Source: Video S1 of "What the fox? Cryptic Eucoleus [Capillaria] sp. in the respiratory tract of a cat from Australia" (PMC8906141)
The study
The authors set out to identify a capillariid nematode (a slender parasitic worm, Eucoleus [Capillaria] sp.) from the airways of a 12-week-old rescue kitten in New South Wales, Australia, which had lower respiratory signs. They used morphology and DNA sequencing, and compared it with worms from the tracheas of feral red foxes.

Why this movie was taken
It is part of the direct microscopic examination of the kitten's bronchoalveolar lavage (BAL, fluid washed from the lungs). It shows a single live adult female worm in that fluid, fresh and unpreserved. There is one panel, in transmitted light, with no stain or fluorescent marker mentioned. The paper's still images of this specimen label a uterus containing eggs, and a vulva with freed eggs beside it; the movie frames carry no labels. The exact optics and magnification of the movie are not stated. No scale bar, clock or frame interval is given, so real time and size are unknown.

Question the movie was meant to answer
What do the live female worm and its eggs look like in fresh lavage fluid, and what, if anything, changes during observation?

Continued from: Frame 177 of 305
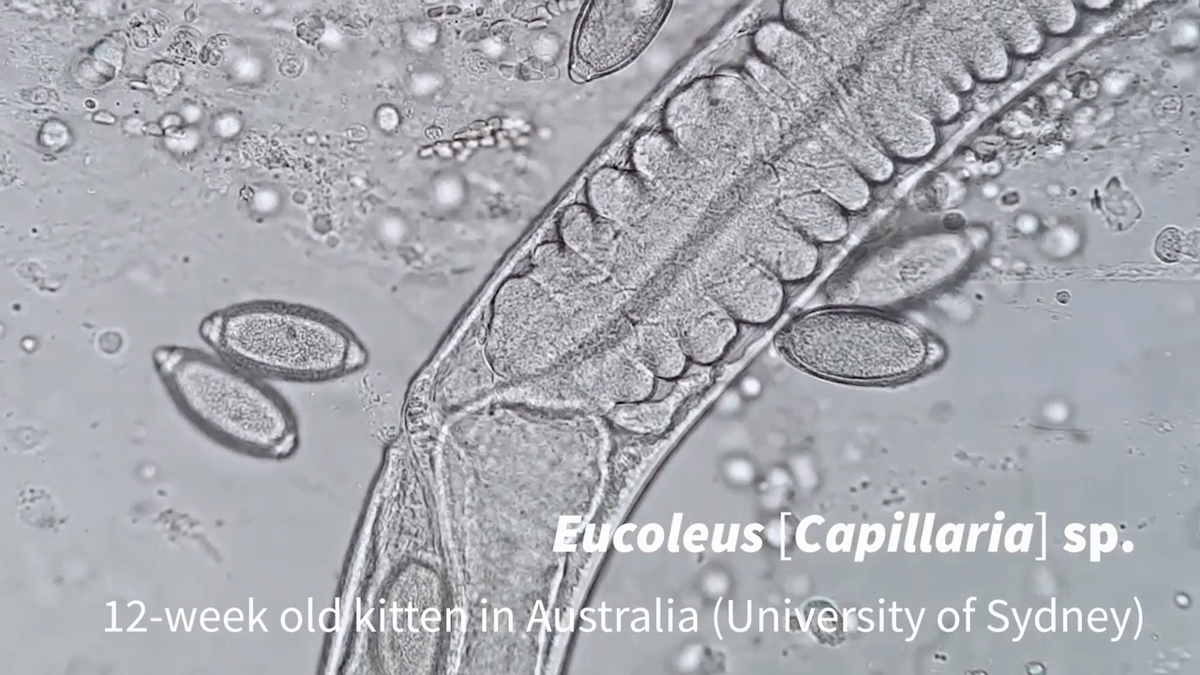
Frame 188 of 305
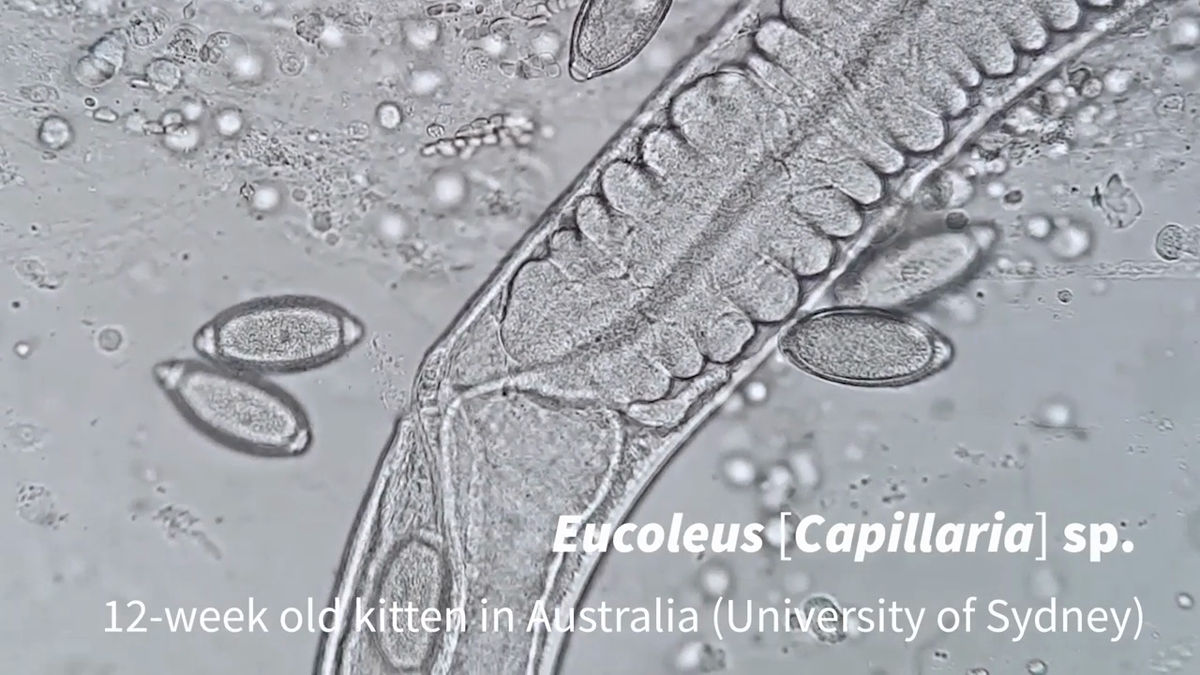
The female keeps sliding headward, gradually, and lays no egg. Her vulval side leads: the vulva and front of the intestine advance about twice as far as the dorsal stichocytes, and the stichocytes nearer her head move least. The vulval-side margin of the hind stichosome shortens by about 6% while its dorsal margin keeps its length. That favours active shortening of vulval-side (ventral) longitudinal muscle over slow relaxation after laying, though a roll of the body could contribute and the muscle itself is not resolved.

The next egg is carried along but lags the vulva by a few percent of its length, so there is no uterine push and the supply of eggs remains paused.

The two laid eggs now turn more than they travel: their ends nearest her swing headward, in the same sense they have turned since laying. Fluid dragged along by her wall may help, but it cannot be the only cause, because the turn began before the wall moved headward. The newer egg turns somewhat more than its neighbour, opening the angle between them. Their contact therefore lets them pivot, which weakens my earlier idea of adhesion, though loose sticking remains possible.

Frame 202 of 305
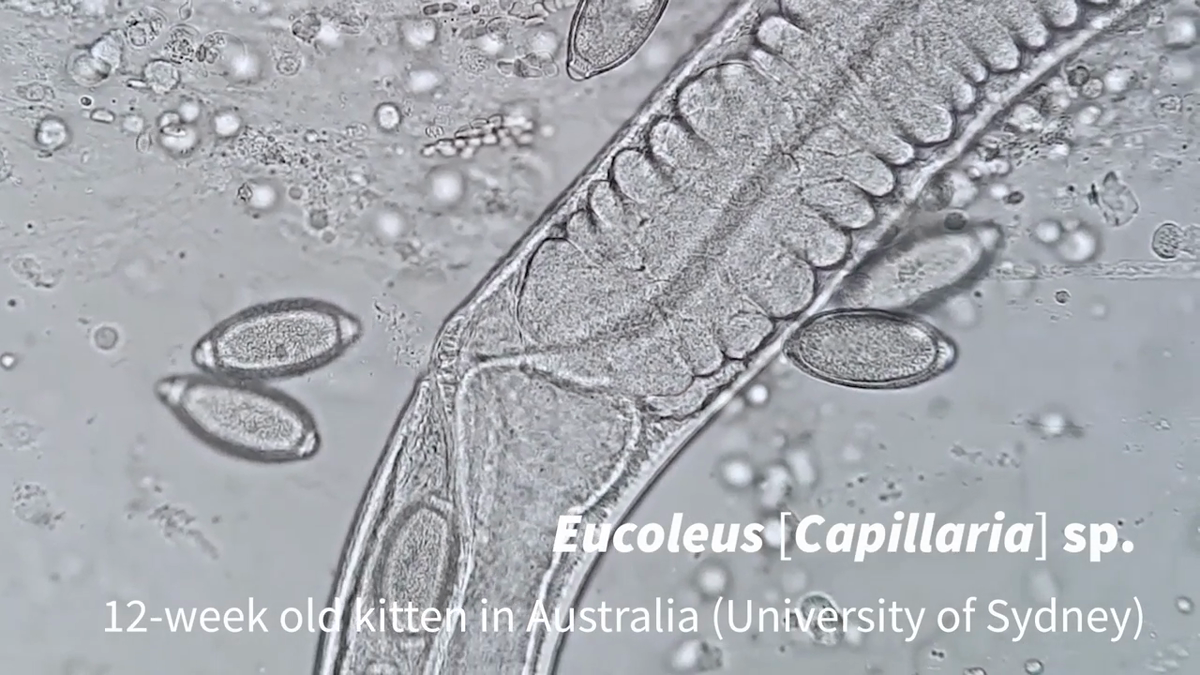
The female keeps drawing her vulval region headward, in small steps, and lays no further egg. Her vulva, hindmost stichocytes and the front of the intestine shift plainly past the nearly still eggs and debris on her other side. The stichocytes nearer her head move less, so this stretch is shortening: its vulval-side margin loses another 6% or so of its length while the dorsal margin does not change. One-sided contraction of longitudinal body-wall muscle, pulling the vulva forward, explains this best, although a small roll or change in depth could add to it.

The next egg moves headward with the vulva but falls very slightly behind it, so there is still no uterine push.

The two laid eggs turn further in the same direction, their near ends swinging headward, but now by similar amounts of only a few degrees. That fits continued drag from fluid carried along by her body wall, and the shared turning neither proves nor excludes loose sticking.

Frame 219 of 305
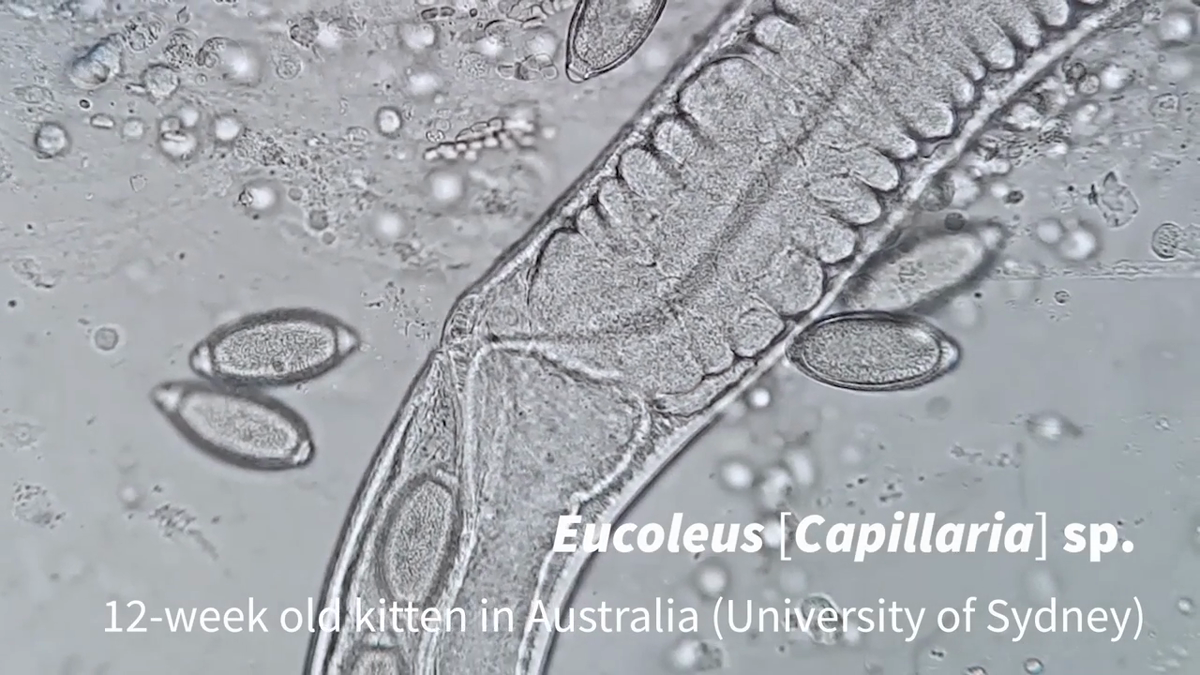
The female keeps drawing her vulval region headward and lays no egg. The vulva, hindmost stichocytes and front of the intestine advance steadily, past nearly still eggs and debris on her other side. The intestine's front edge advances further on her vulval side than opposite, and the vulval-side stichocyte lobes crowd together as their margin shortens by about 6% again, with no change dorsally. Longitudinal muscle on that side, ventral in nematodes, is therefore probably shortening more, although roll could add to the effect.

Her next egg travels with her and barely gains on the vulva, while the egg behind it comes into view. Her whole reproductive tract is therefore being carried forward, with no clear uterine push.

The wisps shed at laying persist as a loose granular cluster that follows the vulva headward. The two laid eggs instead stop turning, or turn back by no more than a degree or two, and creep slightly tailward. Simple wall drag would carry them the other way, so return flow in the wet mount is more likely.

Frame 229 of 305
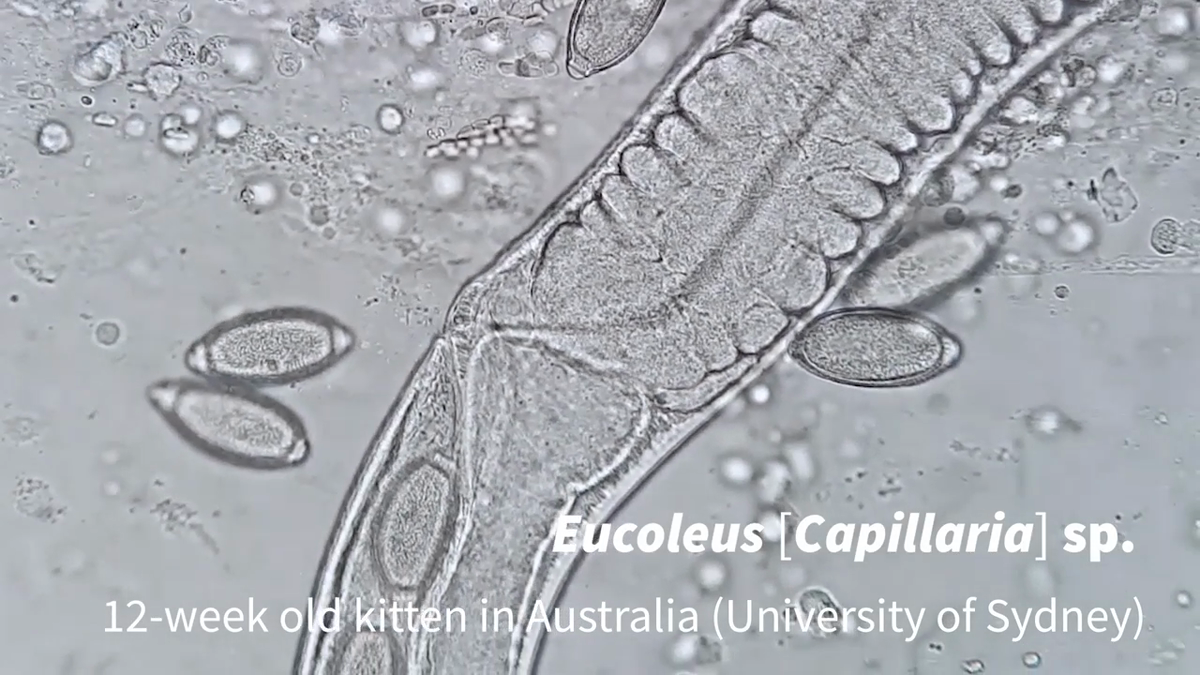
The female continues easing headward and lays no egg, but the stretch behind her vulva now also bows slightly toward her vulval side. The vulva, front of the intestine and retained eggs advance gradually past nearly still debris, with the stichocytes moving less. Uneven shortening of her longitudinal body-wall muscle could produce both the advance and the bowing, although the unseen hind body may also be pushing this stretch forward.

Both retained eggs advance slightly further than the vulva, so the leading egg seems to gain a small fraction of its length on the opening. A gentle uterine push is possible, but it is not established: bending alone could shorten that path, and the egg shows no obvious squeezing.

The two laid eggs drift slightly away from her, keeping their angle and contact. Fluid displaced by the bowing body wall could carry them together, while the earlier turning has paused. Their plugs and granular contents remain unchanged.

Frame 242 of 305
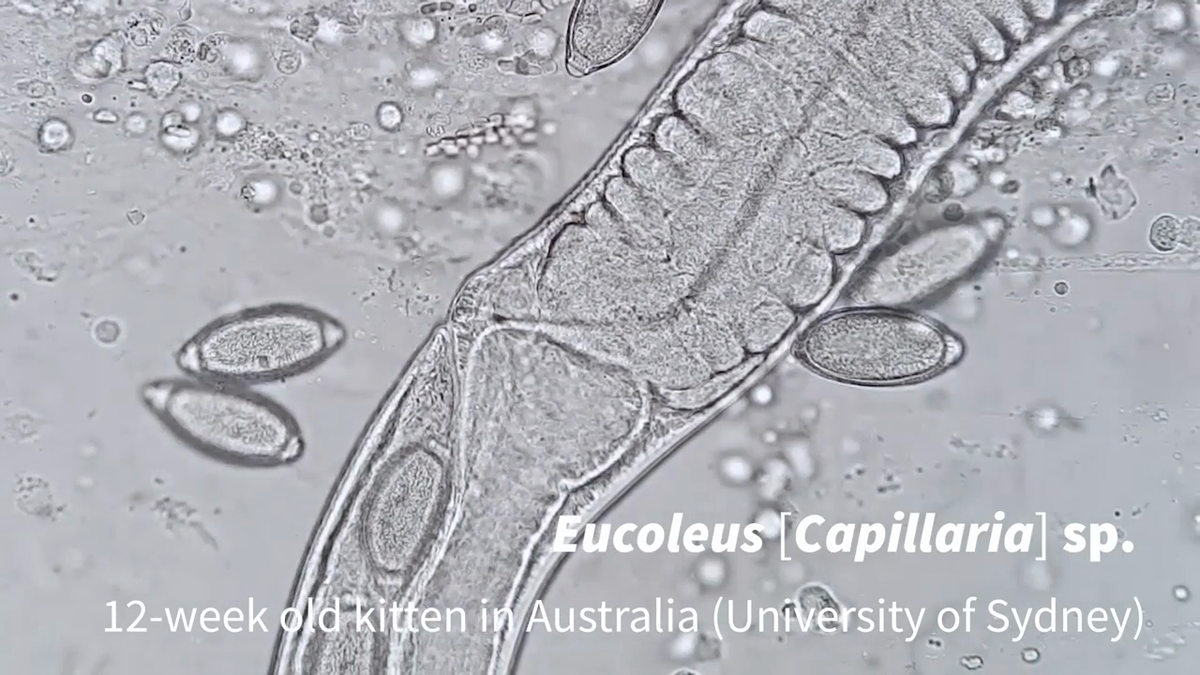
The female swings the stretch behind her vulva further toward the vulval side, gradually, and lays no egg. The vulva itself advances only slightly and the stichocytes hardly shift, so the swing partly straightens the bend where oesophagus meets intestine. Both walls of the hind stretch move together with little change in body width, which points to bending rather than a local squeeze. Ventral longitudinal muscle shortening, or dorsal muscle relaxing, could produce this, as could a push from the unseen hind body.

Both retained eggs swing along with her tract, but the leading egg makes no clear gain on the vulva and keeps its shape. The gentle uterine push considered in my last note therefore finds no support here, and bending probably explains that earlier gain.

The two laid eggs drift a little further from her, still together, while eggs on her other side barely move. Fluid displaced ahead of her swinging wall probably carries them.

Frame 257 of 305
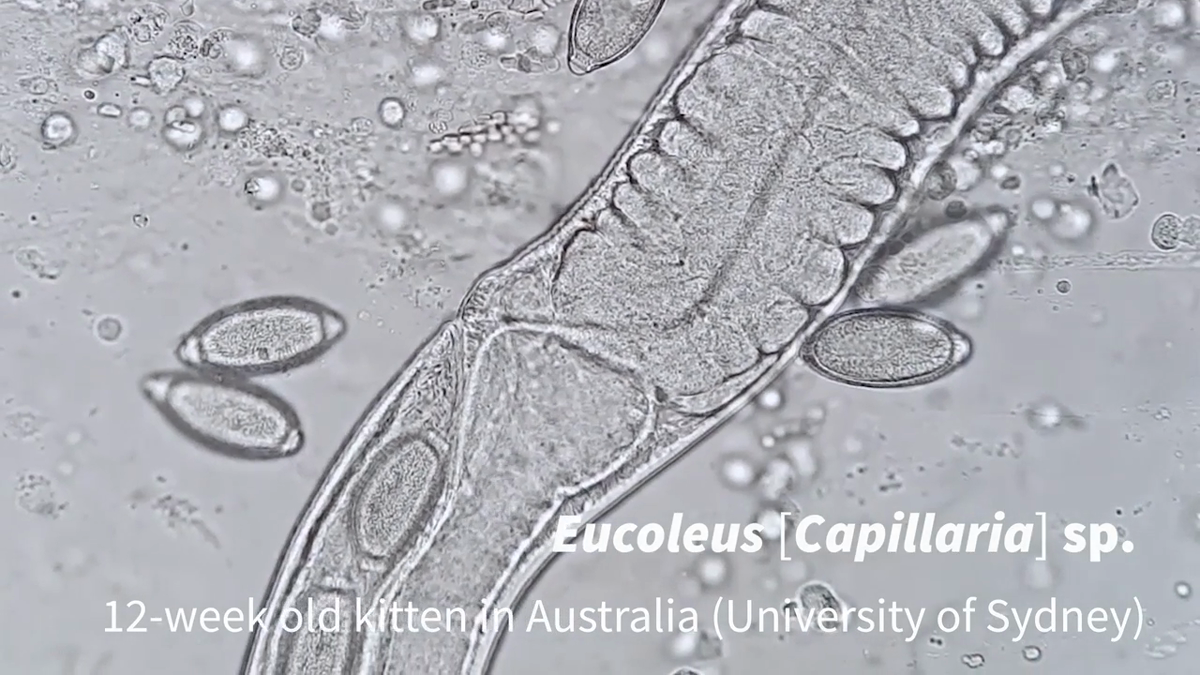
The female's bend at the junction of oesophagus and intestine passes through straight and starts to reverse, gradually, and she lays no egg. The stretch behind the vulva swings further toward the vulval side, while the hindmost stichocytes and the vulva shift toward the opposite side. Those nearer her head move less. The vulval-side margin of the hind stichosome shortens slightly as the dorsal margin lengthens, so her vulval side is becoming the inside of the curve. Ventral longitudinal muscle shortening, with dorsal muscle relaxing, would fit better than the hind body simply pushing everything forward, although bending elsewhere could contribute.

Her dorsal wall presses outward on the free egg touching it, which shifts away from her further than nearby debris does.

The leading egg swings and tilts with her tract but hardly gains on the vulva, and more of the egg behind it comes into view. Her body-wall movement is therefore not yet accompanied by clear expulsion, so bending alone does not force an egg through the vulva.

The two laid eggs almost stop moving, which suggests that her slow swing now displaces little fluid around them.

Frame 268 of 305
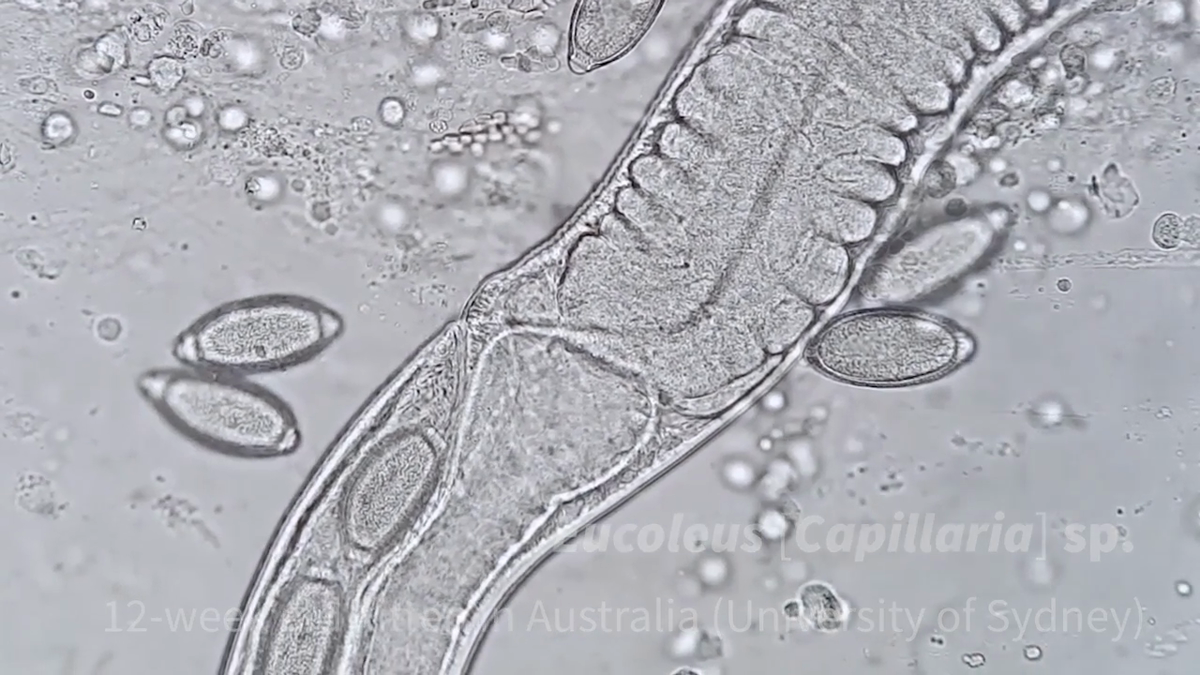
The female keeps bending at the oesophagus–intestine junction and lays no egg. The stretch behind her vulva swings a little further toward the vulval side, while the vulva and the front of the intestine almost hold their places, so the junction acts much like a hinge. Uneven tone in her ventral and dorsal longitudinal muscle probably produces this, although the unseen hind body could still be levering it. The vulval-side stichosome margin has almost stopped shortening, so that contraction may be nearing its end.

The stichosome's dorsal wall goes on nudging the free egg touching it, which shifts a little further from her while nearby debris stays still. That supports a real, if small, opposed movement of her front stretch. The two laid eggs also creep outward together.

Both retained eggs swing with the tract, and the leading one makes no clear gain on the vulva. As the caption fades, the egg behind is easier to see: it remains separate, and the gap shows no closing. The next laying remains paused.

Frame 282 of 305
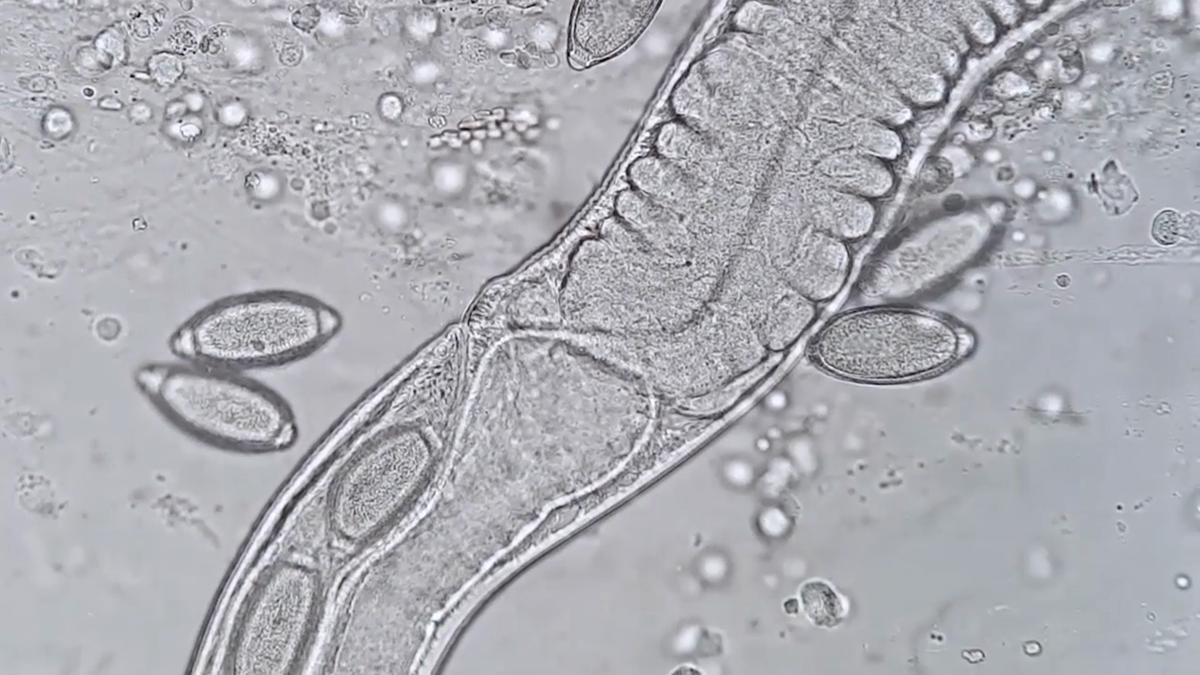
The female keeps swinging her hind stretch toward the vulval side, gradually, and lays no egg. Her headward pull on the vulva has ended and slightly reverses: relative to the debris and the laid eggs, the vulva, the front of the intestine and the nearest vulval-side stichocytes ease tailward by about 5% of an egg's length. The dorsal stichocytes move mostly with the drift of the preparation, and the vulval-side stichosome margin no longer shortens. Both walls of the hind stretch move together at nearly constant width, which still fits uneven tone in her ventral and dorsal longitudinal muscle or leverage from the unseen hind body.

The leading egg pivots rather than advances: its front pole nearly keeps its distance from the vulva while its rear pole swings with the tract. The next egg follows, and the gap between them is preserved. With the caption gone, its front plug is clearer, indicating that plugs form before laying. Bending is thus reorienting the queue without visibly moving it toward the opening, so uterine muscle is probably still between pushes.

The two laid eggs scarcely move relative to the debris, suggesting that little fluid is displaced around them.

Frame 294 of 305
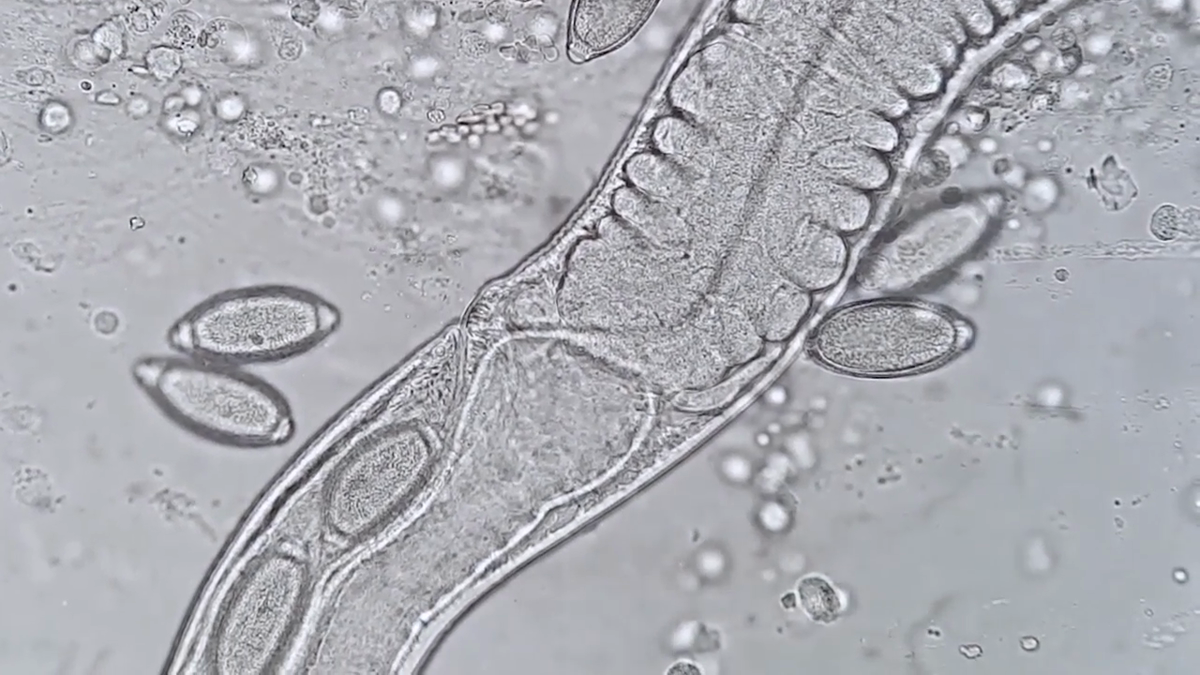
The female keeps swinging her hind stretch slowly toward the vulval side and lays no egg. The preparation drifts headward slightly and her dorsal stichocytes and those nearer her head follow it, but her vulva and the front of the intestine do not, so relative to the debris and the laid eggs they ease tailward by about another 5% of an egg's length. The vulval-side stichosome margin lengthens a little at the same time, which suggests that the earlier ventral contraction is beginning to relax. Behind the junction, displacement grows toward her tail: the leading egg barely moves relative to the vulva, while the egg behind it swings clearly with the body wall. Body width stays nearly constant, so this is bending, not a local squeeze. Uneven muscle tone still fits, but motion increasing toward the tail is also what leverage from the unseen hind body would produce.

More of the second egg comes into view, mainly because the tract swings; its gap to the leading egg shows no closing. The uterus is therefore still not visibly feeding eggs forward, even as the body wall moves. The laid eggs, no longer travelling relative to the debris, keep their plugs and granular contents.

